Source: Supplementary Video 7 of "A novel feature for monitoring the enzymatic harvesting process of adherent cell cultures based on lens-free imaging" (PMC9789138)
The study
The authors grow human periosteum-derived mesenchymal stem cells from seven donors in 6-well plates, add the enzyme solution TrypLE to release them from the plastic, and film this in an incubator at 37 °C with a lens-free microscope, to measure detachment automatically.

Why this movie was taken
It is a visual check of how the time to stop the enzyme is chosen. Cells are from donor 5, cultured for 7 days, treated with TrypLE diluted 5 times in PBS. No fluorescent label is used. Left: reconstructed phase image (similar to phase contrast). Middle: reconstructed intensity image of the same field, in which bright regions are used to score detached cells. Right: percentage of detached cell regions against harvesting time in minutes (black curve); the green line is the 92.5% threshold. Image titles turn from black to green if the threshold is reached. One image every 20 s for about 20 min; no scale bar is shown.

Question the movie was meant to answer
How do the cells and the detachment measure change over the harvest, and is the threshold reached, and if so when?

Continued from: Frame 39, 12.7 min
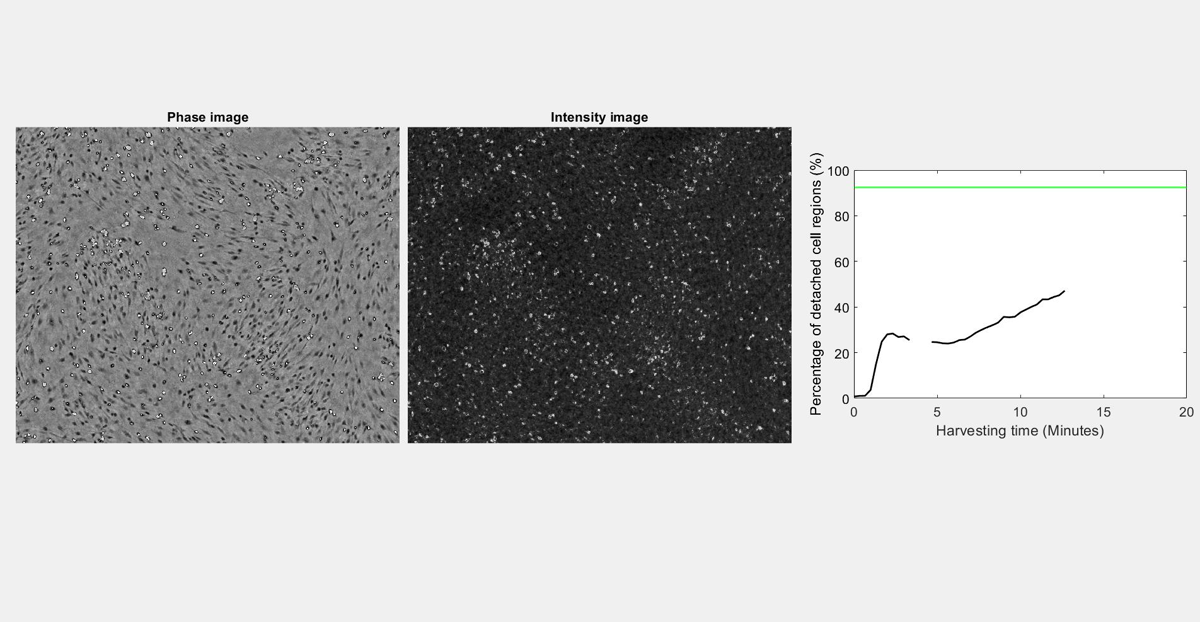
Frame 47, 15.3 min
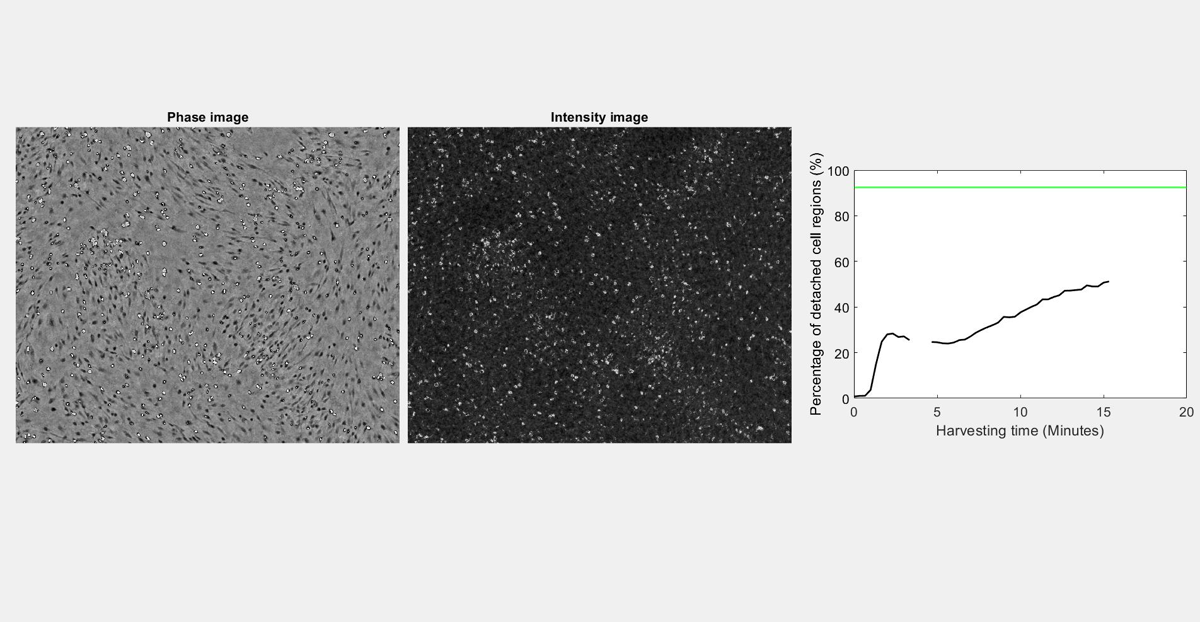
Release is slowing again, with the cells still giving way one at a time. The detachment score rises only from about 47% to 51%, near 1.5 points per minute and roughly half the previous pace, so the easing that began after about 11.3 min has continued. It moves in small steps with flat stretches between them, and steps this small may be partly measurement noise.

The earlier increase in each remaining cell's chance of failing has therefore not lasted. The attached pool has shrunk too little to explain a halved rate, so the cells still holding on probably have stronger or better-shielded anchors, such as adhesions buried in dense matrix. Falling protease activity is a less likely alternative, since TrypLE is generally stable at 37 °C.

The swirls of narrow, dark-centred spindles persist and the rounded groups stay in place, so many cells remain anchored and there is little sign of free drifting. At this pace the score would end below 60% at 20 min, far short of 92.5%.

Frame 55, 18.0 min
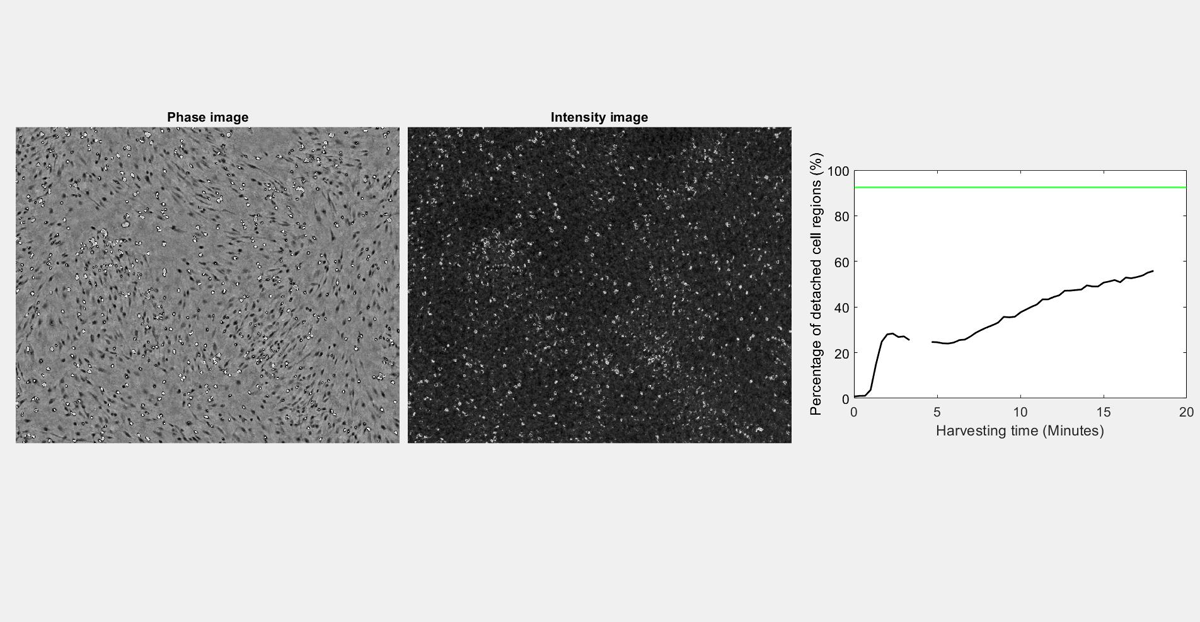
The cells are still rounding up slowly, and the slower release seen at 15.3 min has held. The detachment score goes from about 51% to 56%, near 1.7 points per minute. A dip at 16.0 min is reversed within 20 s, so it is probably measurement noise rather than re-spreading. The last minute is slightly steeper, but too briefly to show a new acceleration.

After 18 min of digestion, narrow, dark-centred spindles still keep the swirling alignment, and the rounded groups stay where they were. A slow rate sustained this long fits cells held by stronger or better-shielded anchors, though weaker contraction in the remaining cells could also delay rounding. The still well probably matters too: without tapping or flow, cells must retract by their own tension, and rounded ones can stay on their last tethers. At this pace the score would end near 60% at 20 min, so the threshold is very unlikely to be reached.

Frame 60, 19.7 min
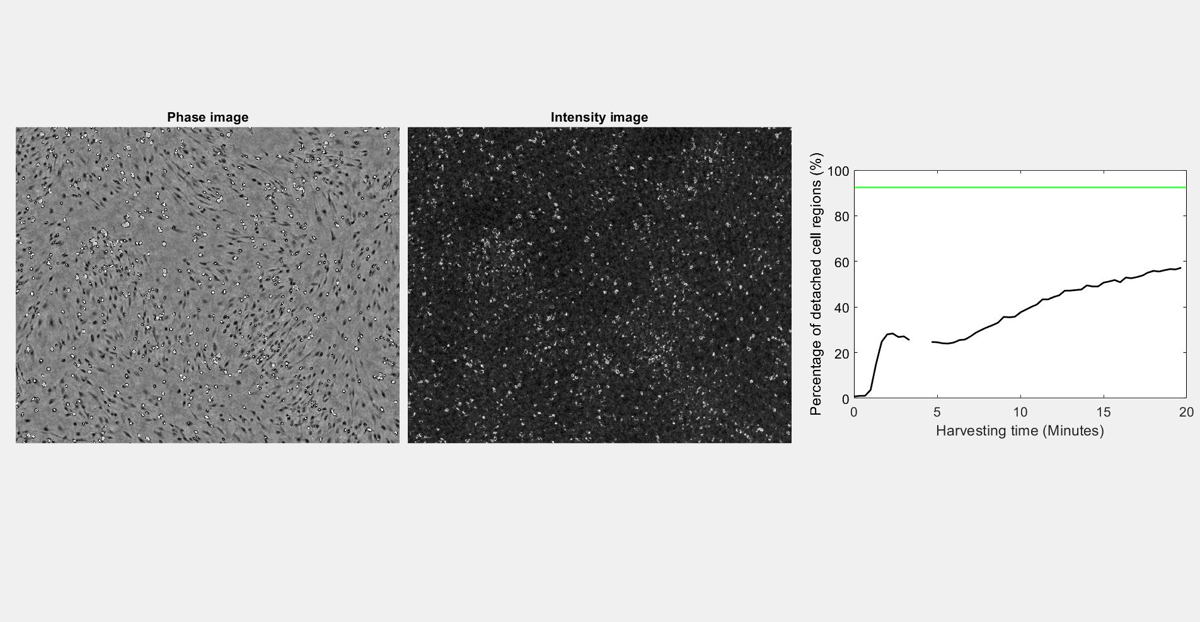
The harvest ends incomplete, with release slowed almost to a standstill: the detachment score creeps from about 56% to 57% in 1.7 min, under 1 point per minute and close to its own jitter. The steeper last minute before 18.0 min was therefore no acceleration, and my estimate of nearly 60% at 20 min was slightly high.

The cells hardly change. Narrow, dark-centred spindles keep their swirls, and the rounded groups remain where they formed in the first minutes. The threshold is never reached, so by this measure there is no point at which to stop the enzyme.

Over the whole movie, a weakly held subset rounded quickly, the sheet stalled while some incompletely rounded cells dimmed in place, then better-anchored cells failed one by one at a rate that peaked around 10–11 min and afterwards fell. Fivefold-diluted protease probably cuts too slowly to free the rest in 20 min, particularly where a week's matrix shields adhesions, but without an undiluted control here dilution cannot be separated from donor or matrix effects.

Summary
Periosteum-derived mesenchymal stem cells normally stay flat because integrin adhesions to matrix resist their actomyosin tension. TrypLE cuts those anchors, and cells that lose enough of them round up, focusing light into bright intensity spots. In other cells, partial loss of adhesion triggers actomyosin-driven rounding, which speeds further adhesion loss (PMC10165398). At 0.0 min the sheet was spread and aligned in swirls. After a lag of about 0.7 min, a first subset rounded quickly, taking the score to about 28% by 2.3 min. The score then sagged to about 24% at 5.7 min, across two failed acquisitions (3.7 and 4.3 min), because some cells dimmed in place. From about 6 min cells rounded one by one throughout the sheet, fastest around 10–11 min, reaching 47% at 12.7 min, then more slowly to 57% at 19.7 min.

The early groups of rounded cells stayed where they formed; the largest gained more rounded cells. Many cells still end as compact, aligned spindles.

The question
The movie answers this clearly for the measure: the 92.5% threshold is not reached by 19.7 min. The score ends near 57%, and the titles stay black in every frame. Detachment ran through a lag (0.0 min), a fast burst and plateau (3.3 min), slow release (12.7 min) and a slowing tail (19.7 min), with an unscored gap between 3.3 and 4.7 min. For true release the answer is only partial, because the intensity score reports rounding and brightness: rounded cells may be tethered, and dark compact cells may be weakly held. In the paper's comparable movies of undiluted enzyme the threshold is reached, at about 10.3 min (donor 2, day 3), 9.7 min (donor 4, day 5) and 1.3 min (donor 6, day 7). That fits slow cutting by dilute protease, but donors differ too, so these movies cannot say whether dilution, donor or matrix caused the incomplete harvest.

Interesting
First, release has two phases separated by a small dip. About two fifths of the cells scored at 2.3 min fell below the scoring level by 5.7 min, yet hardly any of their sites emptied. They became paler and very slightly broader, while other rounded cells stayed bright; many were scored again by the end. Partial rounding that relaxes is therefore likelier than dispersal or drift in the measure. A fast burst followed by a near-plateau and a slow climb also occurs in undiluted donor 4, so two phases are not peculiar to dilution. Confidence is high in the shape, moderate in in-place relaxation, low in its cause. A PBS/EDTA-only control and a myosin inhibitor would test it.

Second, early rounding is weakly clustered, but later rounding is scattered, with new cells no closer to rounded neighbours than those that stay attached. Local matrix or density may influence the first failures, while individual adhesion strength probably dominates later. Confidence is moderate in the pattern, low in the mechanism. Fibronectin and paxillin staining beforehand would test it.

Third, many cells contract into dark spindles yet keep their swirl alignment, which weakens during the first two minutes and then holds. They may be held by tethers at their ends, in a partly contracted state that the score misses. Confidence is moderate. Membrane-labelled imaging, then gentle flow or tapping, would show how firmly they hold.

